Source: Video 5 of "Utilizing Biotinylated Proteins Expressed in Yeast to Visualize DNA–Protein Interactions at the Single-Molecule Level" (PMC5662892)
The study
The authors biotinylate proteins in budding yeast with the BirA–Avi system, purify them, label them with streptavidin-coated quantum dots (Qdot705), and image them with DNA by TIRF microscopy. No cells are filmed; this is a purified system in a flow cell.

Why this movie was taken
It belongs to a test of the substrate preference of labelled RPA, a single-strand binding protein. Biotinylated native lambda DNA (double-stranded) is the substrate on a coverslip coated with partially biotinylated PEG; 0.1 nM RPA-Qdot705 was pumped in and incubated for 5 min. Single merged panel: red is presumably Qdot705 (405 nm excitation) and green the DNA stained with SYTOX Orange (532 nm). General imaging settings were 100 ms exposure, 100 ms interval and 100 µl/min flow; the setup schematic shows flow from left to right. 61 frames, no printed clock. Scale bar 10 µm.

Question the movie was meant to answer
How are the Qdot705 signals positioned relative to the double-stranded DNA, and does either change over time?

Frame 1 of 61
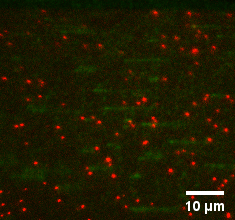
This purified system tests whether RPA, the eukaryotic single-strand binding protein, ignores intact duplex. RPA is a heterotrimer whose OB folds grip exposed bases; other work shows tight binding to single-stranded DNA (PMC10779431), and pairing hides the bases it would grip. The substrate is native lambda DNA, 48.5 kb and about 16 µm long as B-form, presumably held by its biotinylated end through streptavidin on the PEG surface and drawn out by flow. SYTOX Orange reports the duplex, and Qdot705 reports RPA, though not whether each dot still carries protein.

The DNA molecules lie roughly parallel along the flow axis. The longest reach about 11–14 µm, close to full extension; shorter, broader ones are probably slack, fluctuating or broken. Most Qdot705 spots sit in DNA-free areas, and no molecule is coated. The few overlaps, including a small cluster on the central molecule, cannot be taken at face value: DNA light leaking faintly into the Qdot channel lies rotated by about 6° and 2–9 µm away from the merged DNA, so the channels are probably misregistered. Realigned on that leak, the central cluster lies about 3 µm from any DNA, and few spots overlap duplex. The off-DNA spots are probably surface-held, by nonspecific adsorption or Qdot streptavidin binding biotin-PEG.

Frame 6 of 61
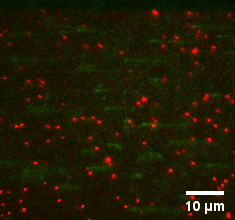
The duplex DNA keeps moving while nearly all the Qdot705 spots hold still, which suggests that most labelled RPA sits on the coverslip rather than on DNA. If the general settings apply, this interval is about half a second. One molecule near the top lengthens from a short segment to about 12–13 µm, while the central molecule's upper neighbour shortens from about 14 to 8 µm. Their upstream ends stay put and the downstream parts vary, as expected for tethering at that end with flow. Thermal motion probably carries distal segments in and out of the shallow TIRF field, so visible length underestimates true extension.

Several Qdot705 spots switch on in place and stay lit, while one of a close pair fades out. Qdot blinking would explain both, although adsorption and loss remain possible. Once the channels are aligned, two faint spots do lie on the right-of-centre molecule, about 4.6 and 5.9 µm from its tethered end. The outer one goes dark and returns at the same place while that DNA is extended to about 13 µm, so its signal does not depend on DNA leaving the TIRF field. Binding there remains unresolved.

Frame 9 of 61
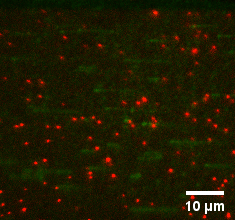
The duplex molecules keep fluctuating on their tethers while the Qdot705-labelled RPA stays where it was, so most of it still looks surface-held. One mid-field molecule stretches past 12 µm and then fades back to about 4 µm one frame later. This quick, reversible change fits distal DNA swinging out of the TIRF field better than breakage. The central molecule drops from about 13 µm to a clear stub of about 4 µm with a faint trace beyond. The Qdot spot drawn upon it in the merge does not shift, but with the channels aligned that spot lies about 3 µm from any DNA, so it reports the surface.

The better test is the right-of-centre molecule. It stays extended to about 13 µm while the outer of its two aligned spots is dark throughout, so that loss is not DNA lifting away; blinking is likelier, and release remains possible. Blinking is also supported off DNA, where spots go dark for a single frame and return at the same place. New spots light up without accumulating along the duplex, as expected if RPA has little affinity for paired bases.

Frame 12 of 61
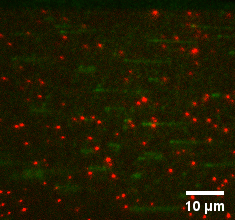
The tethered duplexes keep extending and recoiling independently, while the Qdot705 spots hold their places. One upper molecule goes from about 6 to 13 µm, and the central molecule re-extends past 10 µm after its earlier stub, so it had not broken. The central molecule's upper neighbour briefly reaches about 15 µm, near the full lambda length, then its visible part shortens within a frame. With the channels aligned, a spot lies within about 0.5 µm of that neighbour, roughly 10 µm from the tether. It keeps its place and brightness as the DNA beyond comes and goes, which favours a surface-held dot.

One change deserves caution: a spot about 0.6 µm to the side of the upper-middle duplex, once aligned, brightens from dark in the last frame while that DNA holds near 13 µm. It could be an RPA landing, but the spot was faintly lit at the same place earlier, so recovery from a dark state is likelier. Other dots fade, vanish and return in place, and some disappear, where unbinding or bleaching cannot be excluded. No spot visibly rides with a moving duplex.

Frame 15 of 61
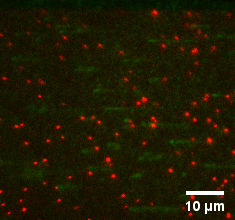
The duplexes keep fluctuating with no visible recruitment of RPA. The upper-middle molecule retracts from about 12 to 5 µm in two frames, while the spot aligned with its side, about 5 µm from the tether, stays lit and brightens slightly. Its signal therefore does not follow the DNA. The central molecule's upper neighbour holds about 14 µm before its visible part shortens to about 8 µm. The lowest molecule instead stays near 13–14 µm throughout, so it may be held at more than one point. It says little about RPA, however, because once the channels are aligned most of it falls at or beyond the edge of the Qdot field.

Lambda DNA naturally carries 12-nt single-stranded ends, but other work puts RPA's affinity for 10–14-nt oligo(dT) in the micromolar range (PMC10779431). At 0.1 nM even an unfilled free end should rarely hold RPA, and no spot swings with a distal end here.

Qdot changes are again in place. One off-DNA spot vanishes for a single frame and returns, as blinking would produce. Others brighten or vanish, where arrival, loss and blinking cannot be separated.

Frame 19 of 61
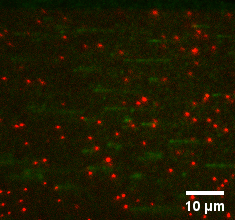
The paired DNA goes on stretching and recoiling without gathering RPA. An upper-left molecule lengthens from about 5 to at least 10 µm, and the upper-middle one from about 8 to 13 µm. The spot that lies beside the upper-middle duplex once the channels are aligned was already lit and does not move. The central molecule does the reverse, its clear part falling to about 4 µm with a faint trace beyond; the Qdot spot that the merge places on it stays put, as expected for a dot that aligned positions put about 3 µm from DNA.

On the right-of-centre molecule, the outer aligned spot is dark almost throughout, although the DNA reaches past it to 8–13 µm. A dark dot or a lost one is likelier than a dot lifted away with the DNA.

Blinking gets further support off DNA: one spot goes dark, returns and goes dark again in alternate frames at one position. Other spots in DNA-free areas are dark by the end, which need not mean RPA has left. A spot near the lowest molecule dims and returns brighter in place, but once aligned it lies more than 4 µm from that DNA's end and says nothing about RPA at the tether.

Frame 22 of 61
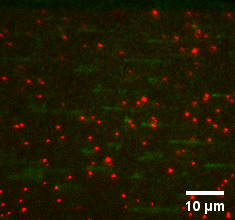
The paired DNA keeps recoiling and re-extending without recruiting RPA. The upper-middle molecule falls from about 12 µm to a faint stub of 2–3 µm in one frame, then recovers to 12–13 µm two frames later. The Qdot705 spot that aligns beside it goes dark in step with the first loss, brightens, then is dark again when the DNA is fully extended. The two signals are therefore uncoupled, as blinking of a stationary dot predicts.

The central molecule's upper neighbour recoils to about 5 µm, yet the aligned spot about 10 µm from its tether stays lit in place. That is hard to reconcile with a dot carried on the departed DNA and favours the surface, although DNA too dim to see could still reach it. On the right-of-centre molecule, the outer aligned spot relights at its earlier position while the DNA stays extended.

New spots switch on in DNA-free areas, so either RPA-Qdots are still adsorbing or dark dots are recovering. The spot near the lowest molecule dims although that DNA stays near 13 µm; aligned, it is not at that tether, so this is Qdot behaviour alone.

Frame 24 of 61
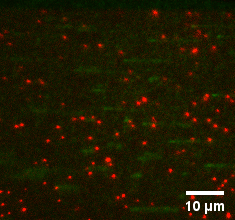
The tethered duplexes still fluctuate without gathering RPA. The right-of-centre molecule shortens to about 5–6 µm for one frame, then recovers to about 8–9 µm. Of the two spots that lie on it once the channels are aligned, the inner, 4.6 µm from the tether, stays lit and fixed, while the outer, 5.9 µm along, goes dark in that one frame and returns at the same place with the DNA. A dot lifted out with the DNA would fit this frame, but the same dot has also gone dark with the DNA extended, so blinking remains likelier.

The central molecule ends as a short upstream segment and a separate patch about 9–13 µm downstream. If both belong to one molecule, the middle has probably lifted out of the TIRF field.

The central molecule's upper neighbour stays recoiled near 5 µm, yet the aligned spot about 10 µm from its tether remains lit, again favouring a surface-held dot. Several other spots go dark for a single frame and return in place, as blinking predicts; some appear or fade for good within the interval, where adsorption and loss remain possible.

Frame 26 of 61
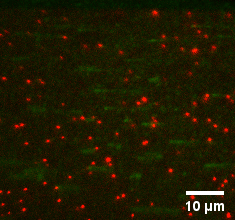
The tethered duplexes keep changing length independently and still recruit no visible RPA. One mid-field molecule grows from about 3 to 13 µm within a frame and holds that length, while the central molecule's distal patch disappears, leaving about 5–6 µm. No Qdot705 spot moves with either.

The right-of-centre molecule refines the earlier reading. Its outer aligned spot is bright as the DNA extends to about 13 µm, then dark in the next frame although the DNA still reaches about 8 µm, past the spot. Blinking of a fixed dot fits that better than lifting from the TIRF field. The inner spot stays lit. Beside the upper-middle duplex, the aligned spot vanishes for a single frame while the DNA there still reaches about 10 µm, and returns in the next as the DNA shortens, the opposite of what co-movement would give.

Elsewhere, off-DNA spots go dark and recover in place. Several new spots appear clear of DNA, including one near the bottom of the field that lights from complete darkness, through adsorption or recovery from a long dark state.

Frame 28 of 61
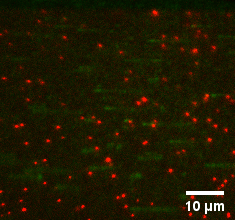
The tethered duplexes again change extension with no sign that RPA follows them. The central molecule grows from about 5–6 µm to roughly 13 µm, while the mid-field one loses much of its distal signal. No Qdot705 spot follows either change, as expected if pairing hides the bases RPA would grip.

The spots that align with DNA again ignore its motion. The one beside the upper-middle duplex dims and then brightens as that DNA's visible part goes from about 12 to 5 µm. The outer spot on the right-of-centre molecule relights in place with little change in the DNA. Both behave as stationary, blinking dots, although a dot on pinned DNA would look the same.

The spot near the lowest molecule lights up again where it had been lost, so a dark period of one stuck dot is likelier than departure, although a new arrival could also explain it. A few spots in DNA-free areas go dark by the end and others appear, where adsorption, loss and blinking remain inseparable.

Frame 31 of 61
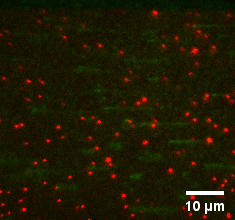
The paired DNA keeps fluctuating and still recruits no visible RPA. The central molecule's upper neighbour grows from about 4 to 13 µm; the spot that aligns with it about 10 µm from the tether brightens from faint over the same frames, but it was already lit at that exact place before the DNA reached it. A surface dot recovering its brightness is likelier than RPA arriving on the duplex. The central molecule regains continuous visibility to about 13 µm, and no aligned spot changes with it.

Right of centre, the visible DNA extends from about 7 to 12 µm. The inner aligned spot stays lit and fixed, while the outer one goes dark as the DNA lengthens past it and begins to return at the last frame. Fading while more DNA enters the TIRF field argues against a dot riding on that DNA and for blinking.

Several off-DNA spots that had been lost come back at the same places, so blinking explains those losses better than RPA release. Others appear and persist or vanish, so adsorption and loss remain possible.

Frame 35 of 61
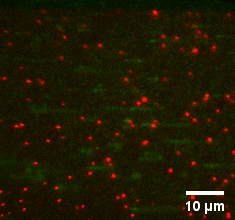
The tethered duplexes go on recoiling and re-extending without gathering RPA. The central molecule falls from about 13 µm of visible DNA to a stub of a few micrometres, then regains its length. Two left-hand molecules lengthen from about 4 to 12 µm. No Qdot705 spot moves or appears in step with these changes once the channels are aligned. A new spot that the merge draws near the distal end of a faint upper-left duplex therefore cannot be read as RPA at a single-stranded end, and a 12-nt end would in any case bind RPA weakly.

The bright spot that the merge draws on the distal part of the right-of-centre molecule drops abruptly to lower intensity and stays there. It lies more than 2 µm from that DNA once aligned, so this is probably one of several co-located surface Qdots going dark.

On the right-of-centre molecule itself, the outer aligned spot brightens, then disappears in a frame when the DNA is extended to about 14 µm. That favours blinking over loss with lifting DNA; the inner spot stays lit throughout.

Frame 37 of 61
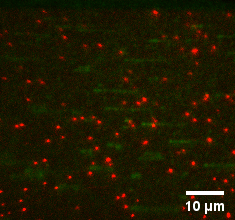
The paired DNA again gains visible length without gaining RPA. A mid-field duplex holds at about 3–4 µm, then reaches about 12 µm within one frame, and the upper-middle one grows from about 6 to 12 µm over two. Once the channels are aligned, no Qdot705 spot switches on along either new stretch, and the spot already lit beside the upper-middle duplex keeps its place and brightness. The central molecule shortens and largely recovers, again without effect on any spot.

Near a short left-of-centre duplex, two spots come on in the merge, one faint and then brighter. Neither lies on DNA when aligned; the nearest duplex to the fainter one is about 1.6 µm away. They are better read as dots recovering from a dark state or landing on the surface than as RPA landing on DNA. On the right-of-centre molecule, the outer aligned spot relights at its usual position, as a blinking dot would.

Two spots elsewhere vanish for a single frame and return in place. Several others are lost, where release or bleaching remains possible.

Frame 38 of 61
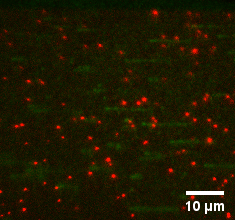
The tethered duplexes swap extended and recoiled states within one frame, still without recruiting visible RPA. An upper molecule gains about 5 µm of visible length, reaching roughly 12 µm, and the central molecule becomes continuous to about 13 µm. The mid-field duplex does the reverse, shortening from about 12 to 4 µm. Once the channels are aligned, no Qdot705 spot appears on the new DNA and none leaves with the old.

The two spots aligned with the right-of-centre molecule are unchanged as its visible part extends from about 8 to 12 µm. Constant position and brightness while the DNA around them changes is what surface-held dots should show, although dots on a pinned stretch of DNA cannot be excluded.

The spot near the lowest molecule goes dark although that DNA stays near 13–14 µm, so its brightness is not tied to DNA extension. Other spots appear or vanish off DNA, and these single-frame changes cannot separate adsorption, loss and blinking.

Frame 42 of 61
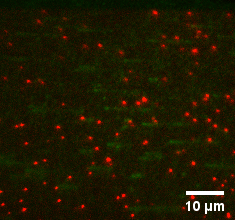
The tethered duplexes keep fluctuating without recruiting visible RPA, while one conspicuous Qdot705 spot goes dark. The central molecule shortens to about 5 µm, re-extends to about 12–13 µm and ends with a gap in its visible DNA. The bright spot that the merge places on its proximal part dims by more than half in the second frame and is dark by the last, without shifting. Aligned channels put that spot about 3 µm from any DNA, so this is not RPA leaving the duplex; blinking, bleaching or release from the surface would all explain it.

The central molecule's upper neighbour recoils to about 5 µm and recovers to 13 µm, and the spot aligned with it about 10 µm from the tether stays lit through the recoil. It weakens in the last frame, when the DNA is back, so it does not follow the DNA.

The spots near the short left-of-centre duplex brighten and fade, but aligned they are clear of DNA. The outer spot on the right-of-centre molecule flickers in place while that DNA stays above 12 µm. The spot near the lowest molecule returns, again fitting a stuck, blinking dot.

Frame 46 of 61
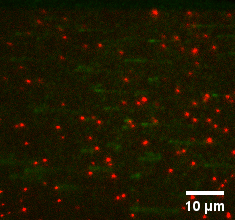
The duplexes go on stretching and recoiling without gathering RPA. An upper molecule loses visible length from about 12 to 4 µm in the last frame, and the central molecule's upper neighbour falls from about 13 to 4–5 µm. The spot that aligns with that neighbour about 10 µm from its tether stays bright when the DNA there has gone from view, so it does not depend on the DNA and is probably on the surface. Two other molecules gain faint length, reaching about 7–9 µm, and acquire no aligned spot.

The bright central spot remains dark through the interval, a longer loss than most. Because it sits clear of DNA once aligned, it does not bear on duplex binding; a long dark state, bleaching and release from the surface all remain possible.

On the right-of-centre molecule, which stays near 13 µm, the outer aligned spot brightens steadily without moving. It is the best-placed candidate for a DNA-bound dot, but it had blinked at this position before. Two spots elsewhere vanish for a single frame and return in place, and the one near the lowest molecule goes dark again while that DNA stays extended.

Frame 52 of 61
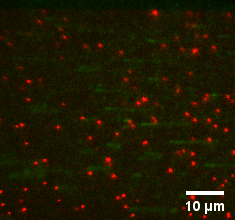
The tethered duplexes still recruit no visible RPA, and the bright central Qdot705 spot now argues against permanent loss. It returns in the first new frame, dims in the next and is then dark, at the same place. Blinking therefore explains its earlier loss better than bleaching or release, although a new arrival at that position is possible. Aligned channels put it clear of DNA, so it is a guide to how surface-held dots behave.

The central molecule re-extends to about 12–13 µm, and its upper neighbour reaches about 13 µm before shortening; neither gains an aligned spot along the new length.

One spot deserves more caution. Long dark, it lights brightly beside the right-of-centre molecule, about 8 µm from the tether and 0.7 µm off the DNA axis once aligned, and then stays lit and still. It could be RPA landing, but it lies off the axis, does not move with that fluctuating DNA, and faint signal had been seen at the same place earlier. Recovery of a surface dot is likelier. The spot near the lowest molecule also returns, as a stuck, blinking dot would.

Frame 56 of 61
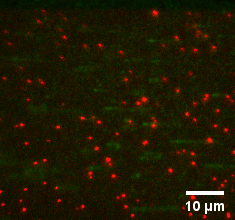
The tethered duplexes keep fluctuating without recruiting visible RPA, while the bright central Qdot705 spot returns once more. It relights in the last frame at exactly its old place, although with the channels aligned no DNA runs beneath it. Repeated returns to one DNA-free position show how strongly these dots blink and make repeated landings unlikely.

The central molecule's upper neighbour stays recoiled near 5 µm for most of the interval. The spot aligned with it about 10 µm from the tether first stays lit, then dims sharply in the last frame without any matching change in the DNA, so the two are uncoupled. An upper molecule extends to about 14 µm and shortens again with no spot following. The recent bright spot beside the right-of-centre molecule stays lit and fixed.

One member of a bright pair of spots nearly vanishes for one frame and recovers in place, and a very bright spot near the top right drops to little more than half its intensity and stays lit, probably because one of several co-located Qdots went dark. Other spots appear or disappear off DNA, where adsorption, loss and blinking remain inseparable.

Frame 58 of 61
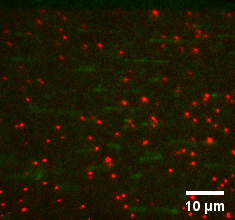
The tethered duplexes still fluctuate without gathering RPA. The upper-middle molecule goes from about 6 µm of visible DNA to about 12 µm of nearly continuous duplex one frame later, and the only Qdot705 spot aligned beside it was already lit and does not move. Such fast recovery again fits DNA re-entering the TIRF field. A higher molecule extends to about 11 µm, also without a spot following.

The spots aligned with the right-of-centre molecule stay lit and fixed, the outer one brightening a little while that DNA holds near 13 µm. The spot aligned with the central molecule's upper neighbour, about 10 µm from the tether, recovers its brightness although the DNA remains recoiled near 5 µm, so its recovery is not RPA arriving with the duplex.

The spot near the lowest molecule nearly vanishes for one frame and returns in place, strengthening the case for a stuck, blinking dot. The bright central spot dims without shifting. One member of the bright pair disappears as a nearby spot brightens where it was already faintly lit, so this need not be RPA hopping.

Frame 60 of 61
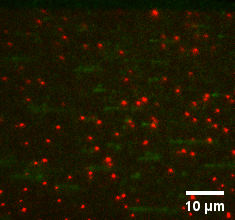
The duplexes keep fluctuating without gathering RPA. The upper-middle molecule breaks into visible segments with a gap, then fades to a short segment with a faint trace, yet the Qdot705 spot aligned beside it stays lit and still. The central molecule's clear DNA also shrinks to about 4 µm or less. Neither change is accompanied by a spot leaving or moving.

The bright central spot recovers full brightness at its usual place. With the channels aligned it lies about 3 µm from DNA, so the shrinking of the central molecule's visible part has no bearing on it. The bright spot that the merge draws on the right-of-centre molecule drops sharply in place within one frame, as it did earlier. It is more than 2 µm from that DNA once aligned, so several co-located surface Qdots switching states is the likely cause, not RPA loss.

The spots that do align with the right-of-centre molecule stay lit and fixed while the DNA reaches about 13 µm. The spot near the lowest molecule dims for one frame and returns. One member of the bright pair also reappears, probably the one just lost, which further weakens any reading of RPA hopping.

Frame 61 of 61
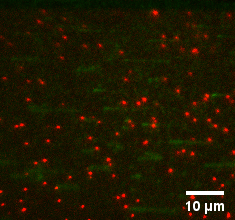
The paired DNA ends the movie still fluctuating and still without visible RPA recruitment. The upper-middle molecule recovers from fragments to a thin duplex of about 12 µm in one frame, so it had not broken, and the one spot aligned beside it was already lit and does not move. The spot near the lowest molecule brightens again in place, as blinking predicts, and the bright spot near the top right returns to full intensity.

Across the movie, Qdot705 spots keep their positions to within a few hundredths of a micrometre while the duplexes move by many micrometres; what changes is their intensity. Once the channels are aligned, about one spot in ten lies within half a micrometre of visible DNA, no more than chance placement gives, and there is no excess at tethered ends. The few that coincide are as still as the rest and blink without regard to DNA extension. This fits surface-held, blinking dots and weak RPA affinity for duplex. It does not exclude rare binding, and this movie has no single-stranded substrate to show that the labelled RPA is active.

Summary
RPA grips exposed bases, so base-paired lambda DNA should offer it few footholds. The movie films this purified system after the 5 min incubation, spanning about 6 s if the general 100 ms interval applies. Duplexes stained with SYTOX Orange lie along the flow axis, most apparently tethered at their upstream ends. Their distal parts repeatedly disappear and return, sometimes within one frame (0.1 s). This fits thermal motion through the shallow TIRF field and argues against breakage; large extension fluctuations are known for tethered DNA in shear flow (PMC12377632). The longest usually reach about 12–14 µm, near full B-form length.

Isolated Qdot705 spots keep their positions to about 0.02–0.03 µm from frame 1 (0 s) to frame 61 (6 s). What changes is intensity: about two thirds of the spots go dark and return at the same place. The bright central spot is dark at frame 42, returns at frames 47–48, is dark again until frame 56 and is bright at frame 61. Blinking explains such returns best, and long dark periods are typical of quantum dots (PMC3497283). No duplex becomes coated.

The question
The merged overlaps cannot be taken at face value. Faint DNA light in the Qdot channel lies rotated by about 6° and 2–9 µm away from the merged DNA and fluctuates with it, so the two channels are probably misregistered. As merged, about 10% of spots lie within 0.5 µm of DNA; after alignment on that leak it is also about 10% (12 of 115), against 8% expected by chance (range about 3–14%). For comparison, in another movie of the study (Video 8) about 85% of Qdot spots lie on DNA, against 10% by chance, and the leak there needs no rotation.

Neither position nor number of spots follows the DNA. The DNA changes visible extension and the Qdots change brightness, independently. Frames 22–24 and 46 show an aligned spot staying lit where its DNA has recoiled; frames 37–38 and 60–61 show DNA lengthening without gaining spots. The movie supports weak RPA affinity for duplex, but only partly answers the biological question: rare binding is not excluded, and there is no single-stranded control, unlabelled-Qdot control or view of the incubation.

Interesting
Spots that appear to sit at upstream DNA ends in the merge do not do so once the channels are aligned (1 of 115, as chance predicts). This removes the evidence for Qdots on tether biotin or RPA on single-stranded ends; a 12-nt end is in any case a poor RPA site, since 10–14-nt oligo(dT) binds only with micromolar affinity (PMC10779431). Confidence in the misalignment is high, because the leak reproduces the DNA pattern, but multicolour beads imaged in both channels would settle it.

The best remaining candidates for binding are two faint spots on the axis of the right-of-centre molecule, about 4.6 and 5.9 µm from its tether, and a bright one that lights at frame 49 about 0.7 µm beside it. All are as still as off-DNA dots, so confidence in DNA binding is low. Reversing the flow, or cutting the DNA, would show whether they move with it.

Two very bright spots, one that the merge draws on the right-of-centre duplex (frames 32–33 and 58–59) and one near the top right (frames 55–56), drop abruptly and later recover fully or partly. Several co-located Qdots, perhaps joined by multivalent streptavidin–biotin contacts, could explain this. Confidence is moderate for multiple emitters and low for RPA clustering. Intensity-step analysis and monovalent Qdots would test it.

Some duplexes stay short and broad, while the lowest stays near 13–14 µm and others recoil. This could reflect slack molecules, fragments or attachment at extra points. The differences are clear, their cause uncertain. End-labelling the DNA and varying the flow would distinguish these.

